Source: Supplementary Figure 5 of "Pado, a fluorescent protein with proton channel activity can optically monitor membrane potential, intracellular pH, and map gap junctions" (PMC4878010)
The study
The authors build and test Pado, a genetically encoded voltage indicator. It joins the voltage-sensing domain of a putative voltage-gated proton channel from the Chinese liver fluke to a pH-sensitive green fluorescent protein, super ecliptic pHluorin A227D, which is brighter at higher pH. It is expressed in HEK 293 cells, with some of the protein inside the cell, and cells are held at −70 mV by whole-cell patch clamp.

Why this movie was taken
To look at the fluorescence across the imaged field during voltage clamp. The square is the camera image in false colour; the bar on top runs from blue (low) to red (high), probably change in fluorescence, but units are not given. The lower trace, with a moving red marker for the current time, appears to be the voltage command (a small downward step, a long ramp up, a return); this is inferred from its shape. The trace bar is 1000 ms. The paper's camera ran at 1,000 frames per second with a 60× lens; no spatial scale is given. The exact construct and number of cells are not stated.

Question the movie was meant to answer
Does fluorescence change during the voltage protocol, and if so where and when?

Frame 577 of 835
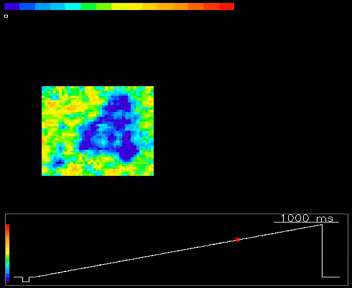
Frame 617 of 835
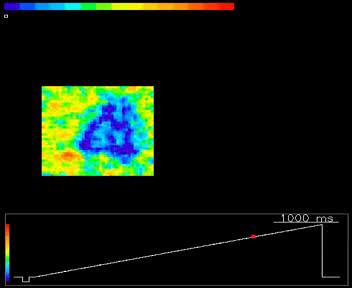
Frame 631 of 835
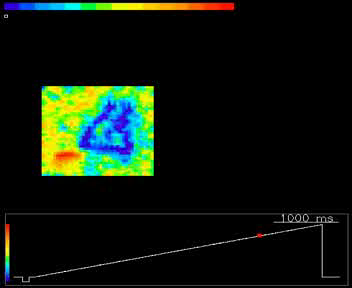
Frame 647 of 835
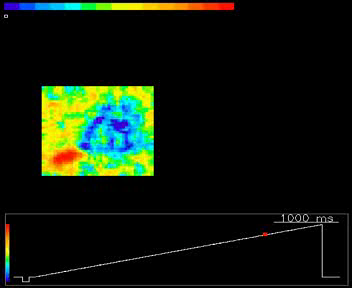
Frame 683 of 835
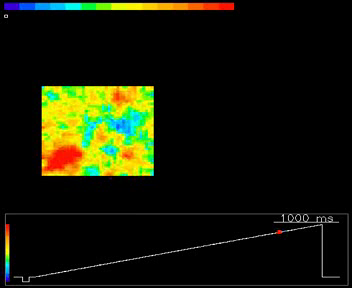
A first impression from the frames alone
Brightening proceeds from the extremities inward, and the right-centre part holds its dimming longest. Seen: the lower-left area is bright by frames 617-631. The upper tip and lower-right corner follow by frame 683, and the interior by frame 715. The right-centre part is still low at frames 683-692, with a small remnant at 715, and it was also among the earliest places to show low spots (frames 215-299). The notes credit intracellular Pado for early brightening, but this order looks like a spatial gradient. Inference: the pipette may supply pH buffer near the right-centre part, so distant regions alkalinize first. Thick central cytoplasm with little membrane per volume would give a similar order. The movie shows neither pipette nor thickness.

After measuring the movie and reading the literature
Cell brightens from its tips inward
In the one cell filmed, as the voltage is ramped up the thin arm brightens first, then the other two corners, then the middle, with a patch near the right side usually measured last; the authors already describe this corners-to-middle order and link pH spread to cell volume.

This rests on one cell, one trial and one movie, and the tests of cause (pipette position, thickness, a second cell) cannot be run. The one geometry test available went against a simple version: reversal time does not follow distance from the cell's projected edge (rho 0.21 with a hand outline, about 0 with three data-driven masks).

What is seen is clear. After converting colours to values, the lower-left arm crosses its baseline at frame 597, the upper tip at 663, the lower-right corner at 669, the S4 centre at 699 and right-centre at 715, about 0.7 s in all. A higher threshold gives the same order. When regions are moved at random, the arm leads in 100% of 300 placements, both corners precede both central regions in 97%, and right-centre is last in 89%. Left-centre and the bright spot, however, reverse with the corners, and right-centre was not especially early to dim.

The order is already in print. The S6 legend, for this same recording, says pH changes first at the three corners and converges in the middle. S4 gives calibrated traces, and the text says cell volume has a dramatic effect on the pH wave. The reader's second explanation, bulky cytoplasm with little membrane per volume, is essentially the authors' own.

It remains the best account of arm and corners against body, at about 60%. The arm rises most and earliest (by eye), and in another cell 2 of 2 process regions rise more than the body. Buffer and zinc experiments tie the brightening to protons. After the ramp arm and corners fall while the centre stays flat, but whole-cell averages also fall after pulses, so this is not specific to an evening-out gradient.

Within the body, timing may partly reflect the mix of surface protein, which dims with voltage, and internal protein. Deeper dimming goes with later reversal (rho -0.29 to -0.67). The mix cannot explain the arm's lead, since the arm has the largest voltage jump. Scaled by that jump, corners and centre have similar rises, so some of the amplitude difference may be optical dilution.

The latest pixels lie near the right margin, not at the widest part. A pipette there would fit, but none is visible, and the correlation with distance from that patch is circular. The display also clips fully at the end.

Conclusion: real, reported by the authors with much the same explanation; the off-centre late patch is a small, unexplained detail of one cell.

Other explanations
1. Pipette supplying buffer/protons near right-centre: about 20% as contributor. Needed test (pipette position) cannot be run; no pipette is visible in S4. For: last patch is off-centre; pipette holds 5 mM HEPES pH 7.2; buffer strength changes the pH signal. The strong correlation with distance from the late patch (rho -0.72; -0.65 without arm) is circular and not counted. Weak against: S4 centre does not fall after the ramp, but ROI 4 is not the late patch.
2. Mixture of voltage dimming and pH brightening: membrane-rich pixels dim more and recross later. About 40% as contributor inside the body. For: deeper trough goes with later reversal, rho -0.59 (-0.48 without arm), -0.29 to -0.67 over masks; the bright spot and left-centre reverse early (675, 669) and dimmer right-centre late (image a check, compared by eye). Against as cause of the arm leading: the arm has the largest jump on repolarization, about 4.6% versus 1.3% at centre (by eye), yet reverses first. Trough values are partly clipped, which weakens this test.
Related: total rise divided by that jump is about 3.5 (arm), 2.0, 2.3 (corners), 2.3 (centre), so the corner-centre amplitude difference could be dilution by unresponsive fluorescence; this goes against a larger pH rise at the two corners, though not against earlier timing.
3. More channels or different gating at the tips: about 15%, not tested.
4. Noise, clipping, threshold or region placement: under 5% for arm-corners-centre; about 10% for right-centre being last (89% of placements).

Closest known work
Nearest: PMC4878010 (opened; the source): same cell, same corners-to-middle order, same volume explanation. Left as new: only the timing map, the off-centre late patch and the failed edge-distance test.
PMC12786307 (opened in passages): Hv1-pHluorin in E. coli, local pH changes with rates differing by position; no tip-to-body wave in a patched mammalian cell.
PMC6396999, PARIS (opened in passages): ArchT with pHluorin-CAAX to map gap junctions, including by subcellular compartment; cites Pado; in the passages read, no order of alkalinization within a cell.
PMC9795003 (not opened, search extract only): calcium signals develop faster in dendrites; a similar pattern for another ion.

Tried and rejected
Wrong field crop, discarded; a check stopped on the background region after printing cell regions, rerun in a check. Not supported: right-centre as an especially early dimming site; projected edge distance as predictor (about 0 with data-driven masks); signal mixture as cause of the arm leading; noise, threshold or placement as cause of arm-corners-centre. Could not be run: post-ramp decay in the movie (100% clipped), pixelwise comparison with resting brightness (figure not loadable), pipette distance, thickness. Correlation with distance from the late patch is circular. Literature searches found no closer paper; they cover titles and abstracts of open papers only.

